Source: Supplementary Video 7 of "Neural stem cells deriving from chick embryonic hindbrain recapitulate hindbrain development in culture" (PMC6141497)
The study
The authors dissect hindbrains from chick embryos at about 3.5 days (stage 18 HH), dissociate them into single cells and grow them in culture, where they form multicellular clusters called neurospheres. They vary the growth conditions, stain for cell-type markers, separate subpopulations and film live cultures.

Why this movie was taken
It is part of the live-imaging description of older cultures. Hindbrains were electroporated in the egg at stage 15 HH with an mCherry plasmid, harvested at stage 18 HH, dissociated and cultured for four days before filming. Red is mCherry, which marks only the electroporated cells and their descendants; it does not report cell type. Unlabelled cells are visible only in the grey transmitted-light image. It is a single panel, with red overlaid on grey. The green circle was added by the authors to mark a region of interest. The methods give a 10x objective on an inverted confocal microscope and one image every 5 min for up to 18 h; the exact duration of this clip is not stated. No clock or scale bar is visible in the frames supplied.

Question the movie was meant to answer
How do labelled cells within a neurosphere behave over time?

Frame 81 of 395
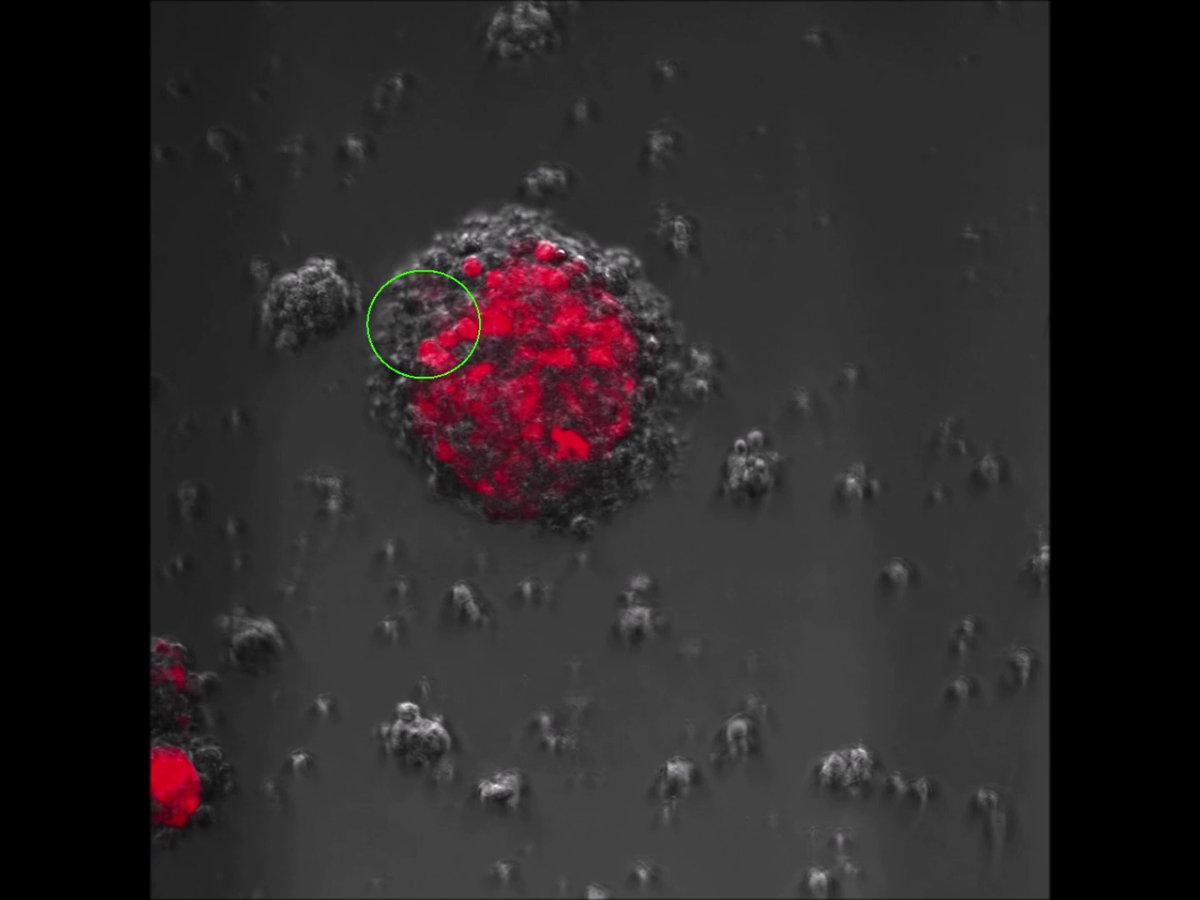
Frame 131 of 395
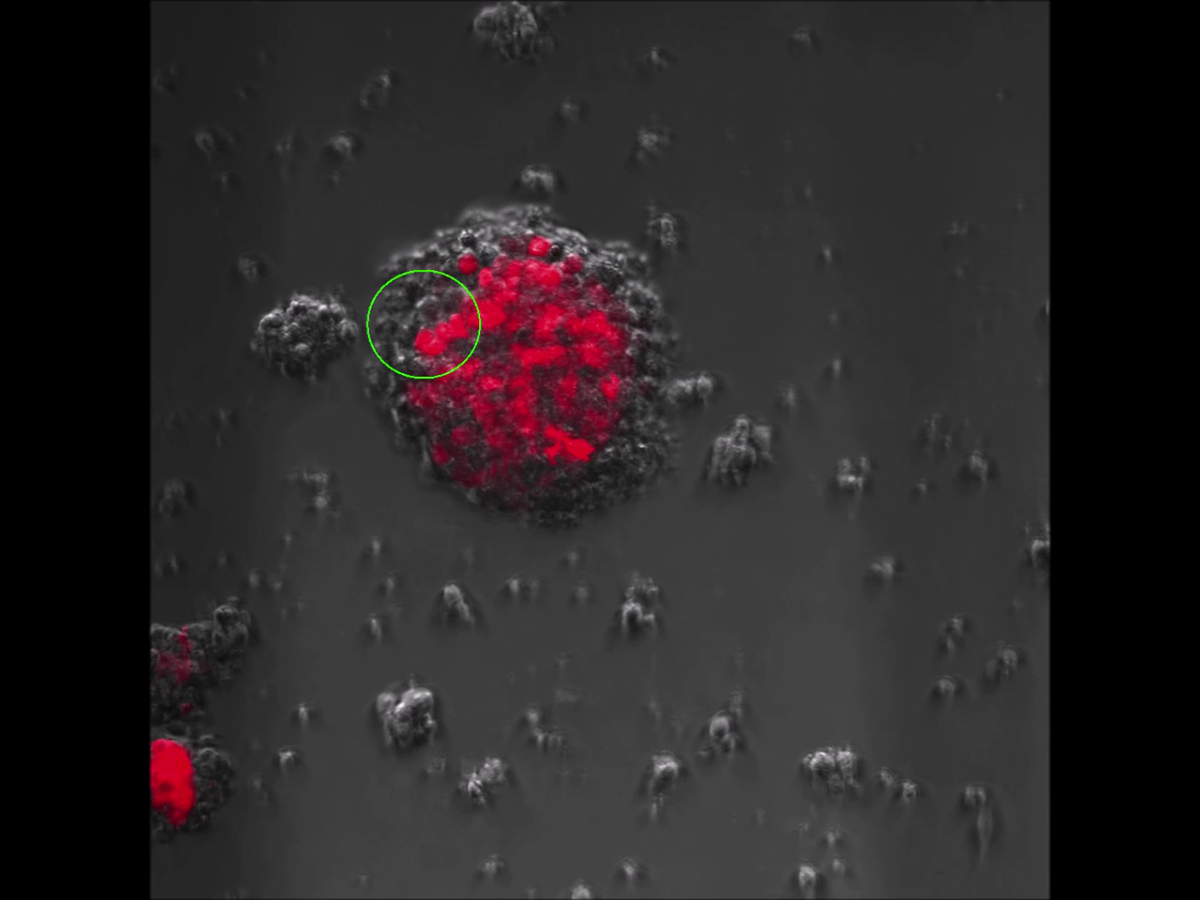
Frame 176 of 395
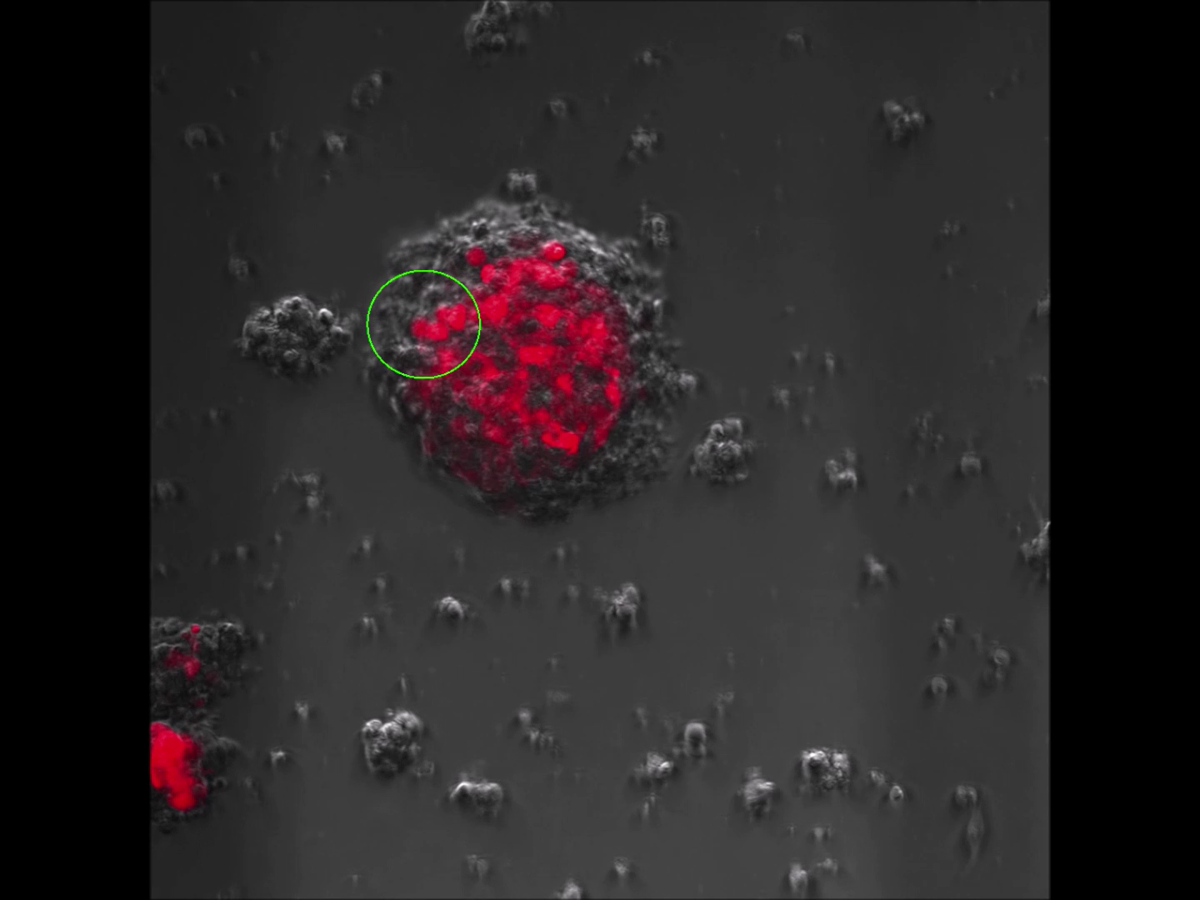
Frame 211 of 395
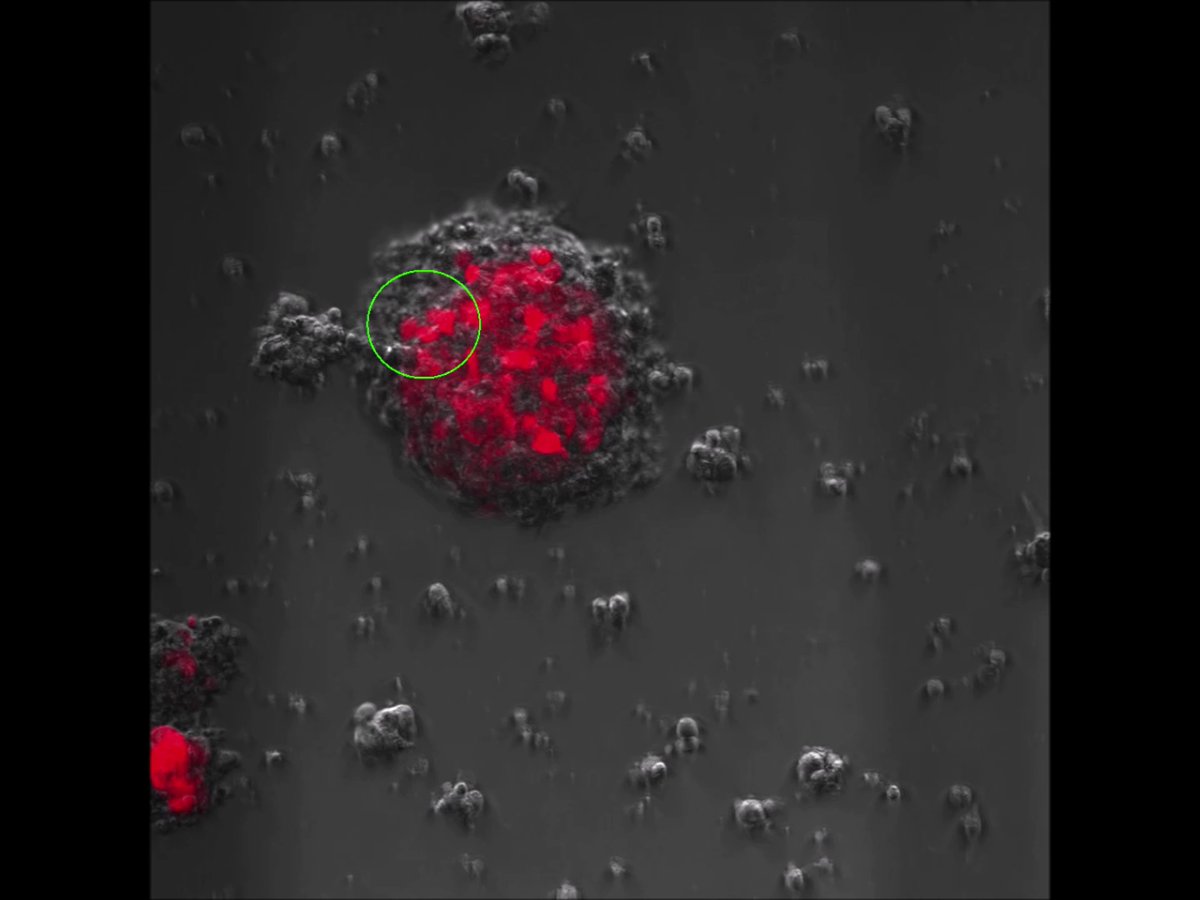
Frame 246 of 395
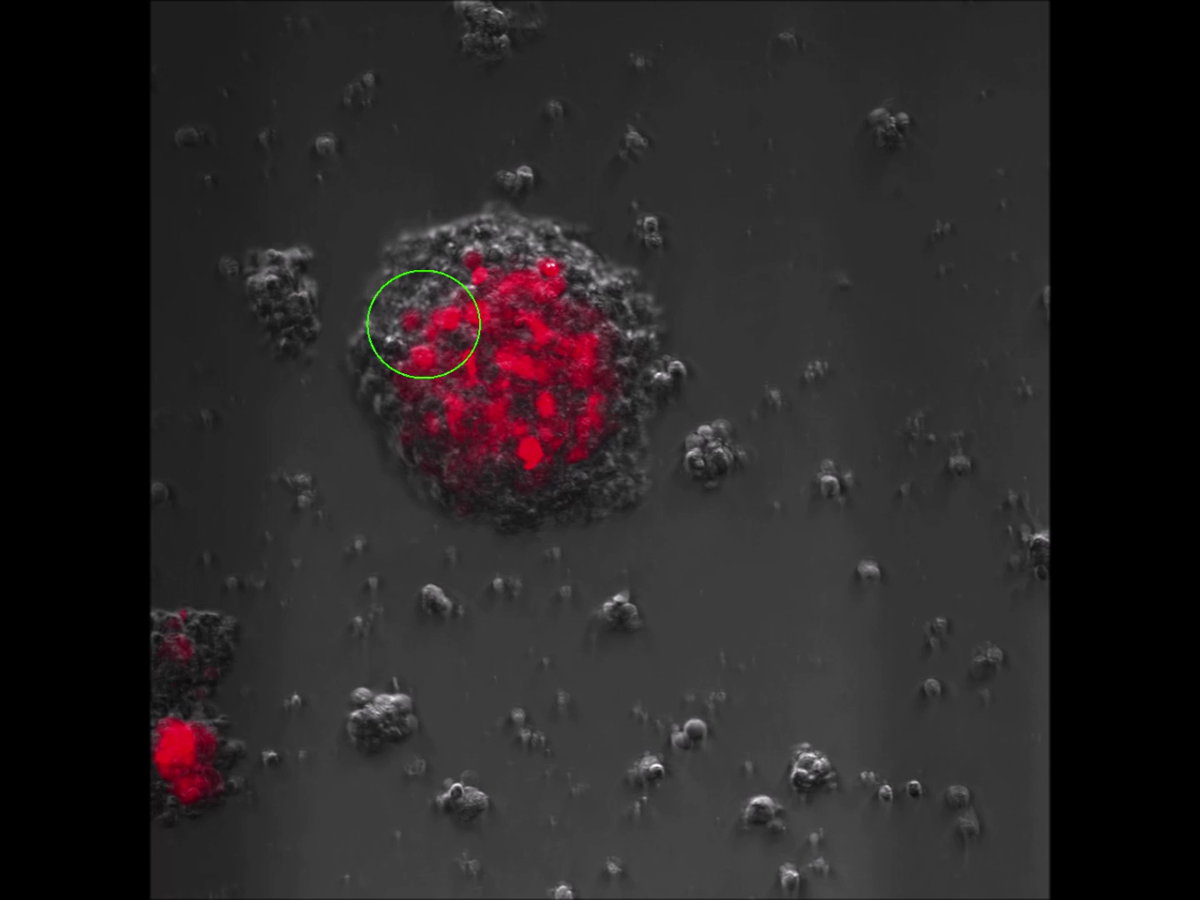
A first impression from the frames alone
Selective merging: one pair of clusters joins while another repeatedly fails in the same dish. A small unlabelled cluster approaches the partly labelled cluster at the field edge, shares its outline by about 112-131 and stays joined as the composite becomes compact. Over the same hours the large neighbour touches the main neurosphere and detaches. Medium, age and substrate are shared, so the difference must lie in the clusters themselves, such as cell type or cadherin profile, surface maturity or contact area. Known differential adhesion between hindbrain populations makes a type-specific rule plausible, but mCherry does not report type.

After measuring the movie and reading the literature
Some cell clusters merge while others separate
In a dish of chick hindbrain cells, one small cluster joined a neighbour and stayed joined, while another touched a large neurosphere through a few cells and then broke away; with one event of each kind, the film cannot show that clusters choose their partners or why the outcomes differed.

No test that the selectivity claim needs can be run on this film: there is no marker of cell type or adhesion, no z-stack, and only one event of each outcome. What follows is what can be seen.

The joining is real. A small unlabelled cluster near the left field edge lies tens of pixels from its partly labelled partner, meets it at about frames 107-122 and then shares its outline. It is still part of the clump at the end, by eye, although the clump is increasingly cropped. Each image is repeated five times, so there are about 78 time points, about 6.5 h if the stated interval applies.

The failed joining is real but overstated. The neighbour on the left of the large sphere reaches it through a knob of one to a few cells from about 167 to 222, and the knob leaves with the cluster at 227-232. The gap profile reads contact at 167-182 and 217-227 but 4-17 px in between, so continuity is a visual reading. One brief approach follows at 267; earlier zero readings are confounded by the green ring. That is one clear contact that breaks, not repeated refusal.

The inference that the difference 'must lie in the clusters themselves' does not follow from one pair of each kind with different partners. A third cluster drifts to the same large sphere and ends abutting its margin, outcome unknown.

Movie 5 shows the same mixture: of three encounters examined, two fuse, including two rounded spheres, and one granular cluster bridges and then leaves. So both outcomes occur together in 2 movies, this one and 1 of 5 others opened.

I first favoured contact width as the cause. The data do not support it: the pair that joined measured 2-7 px wide at first contact and the pair that failed 5-24 px, and two of four thin-link starts across both movies fused. Both non-joining clusters look loose and granular, but so does the one that joined. The cause is therefore undetermined.

The source paper already reports fusion, separation and compaction in Fig 2 and says that early aggregates constantly fuse or depart; Fig 3A uses this movie only for a cell moving inside the sphere. Neurosphere coalescence is known (PMC3367915), as is loss of coalescence with maturity in cancer spheroids (PMC8358442). This is best read as ordinary variability of a known process (about 60%), with selectivity unsupported. Many scored encounters, followed by staining, would be needed.

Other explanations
1) State of the refusing cluster (loose, granular, dying or differentiating cells), about 17%. For: 2 of 2 non-joining clusters (here and movie 5) look loose and granular, and the one in movie 5 has adherent processes. Against: the cluster that joins at the edge is also lobed and granular; appearance only.
2) Contact geometry/torque (broad contact joins, narrow breaks), about 10%. For: the neighbour visibly rotates and swings on its knob. Against: narrow starts fused in 2 of 4 cases across the two movies (both fusing pairs in movie 5 began with a thin link; the two failures did too), and the measured first-contact width here goes the wrong way (2-7 px join, 5-24 px fail). Torque was not measured.
3) Maturity/surface of compacted spheres, about 6%. For: early cancer spheroids coalesce, mature ones do not (PMC8358442). Against: two rounded spheres fuse in movie 5, and a cluster docks at the main sphere's margin here.
4) Cell-type or cadherin selectivity (the reader's reading), about 4%. For: hindbrain segregation by Eph-ephrin and cadherins (PMC8633894, abstract). Against: one event per outcome, mixed dissociated cells, no type marker.
5) Edge clusters only overlap in projection, about 3%. Against: shared outline from about 122 to the end. Not excluded without z.

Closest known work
Nearest: PMC6141497 (source, opened in passages): same cultures, fusion and departure already described; not contrasted pair by pair. PMC3367915 (opened in passages): neurospheres of varying sizes coalesce and fuse, and single cells adhere irreversibly after about 5 s; same kind of merging, but a bridge that later breaks is not what it stresses. PMC8358442 (opened in passages): early ovarian cancer spheroids coalesce and matrix-coated mature ones do not; same contrast of outcomes, other tissue, tested cause. Abstracts only: PMC7387529, spheroid fusion depends on structure and mechanics; PMC11048098, hyaluronic acid inhibits fusion of brain tumour spheroids; PMC8633894, hindbrain cell segregation. Left as new: only the side-by-side contrast within one clip, with no rule shown.

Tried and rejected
Contact width as the deciding factor: my first favoured explanation, lowered to about 10% because measured widths and the narrow-start fusions in movie 5 (2 of 4 narrow starts fused) go against it. Component gap for the neighbour (an earlier version, a check, printed nothing): unstable, discarded. Line profile for the late edge clump: fails as positive control after about 132, not used. Shared drift as the cause of contacts: regional drift differs, not a full cause. 'The main sphere refuses all partners': weakened by the docking cluster, whose outcome is unknown.

